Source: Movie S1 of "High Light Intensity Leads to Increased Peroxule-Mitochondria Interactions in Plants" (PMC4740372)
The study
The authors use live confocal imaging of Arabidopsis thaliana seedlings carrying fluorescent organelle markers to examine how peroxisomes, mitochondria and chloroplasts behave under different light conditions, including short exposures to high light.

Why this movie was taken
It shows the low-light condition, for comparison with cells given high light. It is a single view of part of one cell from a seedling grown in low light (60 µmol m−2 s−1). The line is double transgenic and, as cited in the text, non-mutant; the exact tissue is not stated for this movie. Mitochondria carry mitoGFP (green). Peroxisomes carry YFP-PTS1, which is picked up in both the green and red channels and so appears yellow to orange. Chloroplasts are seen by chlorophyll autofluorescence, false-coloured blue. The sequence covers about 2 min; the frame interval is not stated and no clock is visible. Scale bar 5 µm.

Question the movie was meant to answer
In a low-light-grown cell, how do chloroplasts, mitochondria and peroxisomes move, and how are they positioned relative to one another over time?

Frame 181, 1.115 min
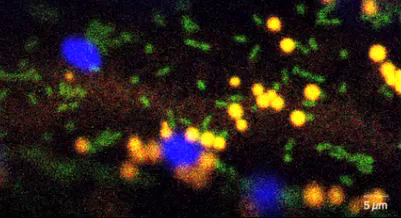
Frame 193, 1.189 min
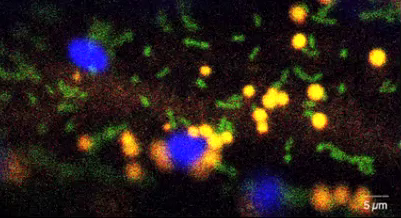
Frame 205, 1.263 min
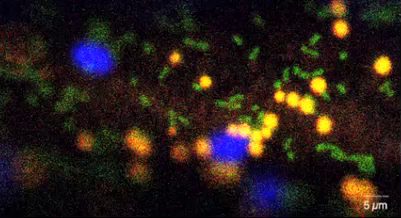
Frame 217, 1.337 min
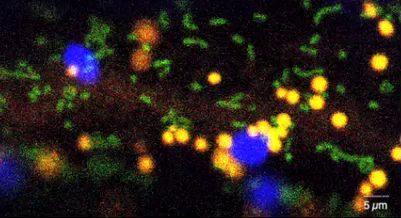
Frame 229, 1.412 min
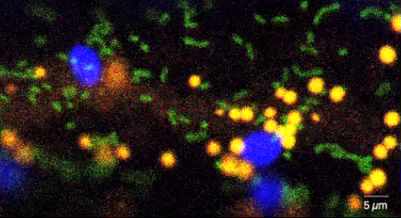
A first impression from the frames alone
The lasting chloroplast-peroxisome contact may be about twice as long as noted and may shift around the margin. Seen: one or two large peroxisomes lie on the lower edge from about 1.08 min, sharpen into a pair by 1.31 min, and remain at the lower-trailing edge through 1.54 min. One then stays at the trailing side to 2.0 min, while the other probably moves to the upper edge. Meanwhile the chloroplast travels roughly 40 µm and many front and upper peroxisomes exchange. The notes date this contact only from 1.591 min. Inference: one contact may have lasted about 55 s through slow and fast flow, moving along the envelope without detaching. That would fit a mobile tether better than either a fixed tether or pure chance. Established: optical-tweezer work elsewhere supports peroxisome-chloroplast tethering.

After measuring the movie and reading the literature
Chloroplast tows one peroxisome for half a minute
In one low-light plant cell, one peroxisome stayed pressed against the rear of one moving chloroplast for about half a minute over roughly 25 micrometres, but the longer 55-second "sliding" contact cannot be shown to involve one and the same peroxisome.

One peroxisome rides behind one moving chloroplast in this low-light cell for about half a minute. The longer claim, a single contact of 55 seconds that slides around the margin, did not survive tracking, and no test of a tether can be run on this movie.

The movie holds 55 distinct images about 2.2 s apart, if the captioned 2 min is right. Around frame 176 the lower peroxisomes are blurred and the chloroplast is nearly still. Between 199 and 205 the chloroplast jumps 6 µm in one interval as focus is lost, and nothing matches the lower object before and after. If it is the same object, it lagged: 32 px against 76 px from 193 to 229. Another peroxisome occupies the rear-left margin until 235. It fits co-movement at every step, but the automatic tracker chose a different link at the jump, so a handover is likely rather than shown.

From frame 241 the evidence is clean. A sharp peroxisome follows the chloroplast for 24-26 µm over about 29 s, through a fast spell near 2.5 µm/s; step sizes correlate at 0.94 and no gap opens. The co-moving prediction misses by at most 6 px while the next peroxisome is at least 20 px away. Near-neighbour links extend this to frame 223, about 36 s. The tracker itself broke at the fastest steps, which only the co-moving test joins.

Is it a tether? Peroxisomes at this chloroplast's margin kept station in 10 of 24 windows, and those 45-70 px away in 0 of 34; but 14 of 24 margin windows did not, and 4 of 61 at 70-110 px did. Free peroxisome pairs also sometimes kept station, 2 of 3 close windows and 4 of 28 distant ones. This favours adhesion over plain shared flow without separating it from an ER or actin cage. The change of angle need not mean sliding: the paper reports association through chloroplast rotation, and in Movie S2 the margin signal swings widely.

The authors caption this movie as lacking sustained association and use 20 s as their mark for mitochondrial clusters. One peroxisome passes that mark. Figures 2-4 and the supplement do not plot it. Attachment was already known from tweezers and laser pushes, and closeness in dim light from distance measurements. What is left is one exception to a caption, from one cell. Contact lifetimes in many low-light cells, imaged faster, in 3D and with an ER marker, would decide whether it is usual.

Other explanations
1. One 55 s contact sliding as a mobile tether: about 10%. For: some lower or rear margin peroxisome is detected in every distinct frame. Against: identity lost at 193-217, and the object lags the chloroplast.

2. Co-transport without direct adhesion (same streaming lane, actin bundle, ER cage or wake): about 35%. For: everything flows rightward. Free peroxisome pairs away from chloroplasts also kept station: 2 of 3 windows under 16 px, 0 of 1 at 16-24, 1 of 12 at 24-40, 4 of 28 at 40-80. Against: near but not touching peroxisomes rarely keep station with the chloroplast. The two cannot be separated here.

3. Chloroplast rotation carrying a fixed contact: about 10% as the full account of the early angular drift. For: in Movie S2 the margin signal changes angle widely (-19°, -140°, -77°, +66°, -78° at different times) and the paper reports association through rotation (Movie S6). Against: from 205 to 229 the leading cluster moved from -7° to +22° and the lower object from -95° to -133°, opposite senses, though the lower identity is uncertain.

4. Out-of-plane overlap mimicking contact: likely for 175-205, when the lower objects are blurred; unlikely for 241-319, when both are sharp, but a single plane cannot exclude an axial gap.

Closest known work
Nearest opened: PMC4740372, the source paper. Same: peroxisomes stay on a moving or rotating chloroplast. Differs: shown in high light or any1, with low light captioned as lacking it. Left as new: one timed tow in low light.

PMC4809892 (opened, passages): review of Gao 2016 tweezers (chloroplast-associated peroxisomes harder to trap and move) and Oikawa 2015 laser push. Same: physical attachment. Differs: force applied, no spontaneous tow timed in the passages read.

PMC9632854 (opened, passages): peroxisome-chloroplast distances shorter in light than dark, with light as low as 10 µmol m-2 s-1. So closeness without high light is known; static distances, no lifetimes.

PMC9802074 (opened, passages): larger proximity areas in light by electron microscopy; static.

PMC13012880 (opened, passages): organelle motility; calls the movement data of the source paper minimal and qualitative.

PMC7935954 (opened, keyword passages only): mitochondria with chloroplasts; different organelle.

PMC4704594 (Gao 2016): not in the open collection, known only through PMC4809892. Barton et al. 2018 (pavement-cell chloroplast interactions): not found by search, not read; it could contain this.

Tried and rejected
One 55 s contact: identity fails at 193-217. Repeated frames: the 6-frame repeat only lowers the true sampling. Gap during the late tow: none at half maximum. Earlier +0.09 µm gap at 211 and larger distances at 223-229: too near blur to count either way. Rigid rotation for the early drift: not favoured. An unambiguous handover from the rear-left peroxisome: not secured, because the automatic tracker disagrees with the co-moving link at the jump. Second partner moving to the upper edge: undecidable. A flow simulation was not run; measured co-travel of non-touching peroxisomes was used instead.

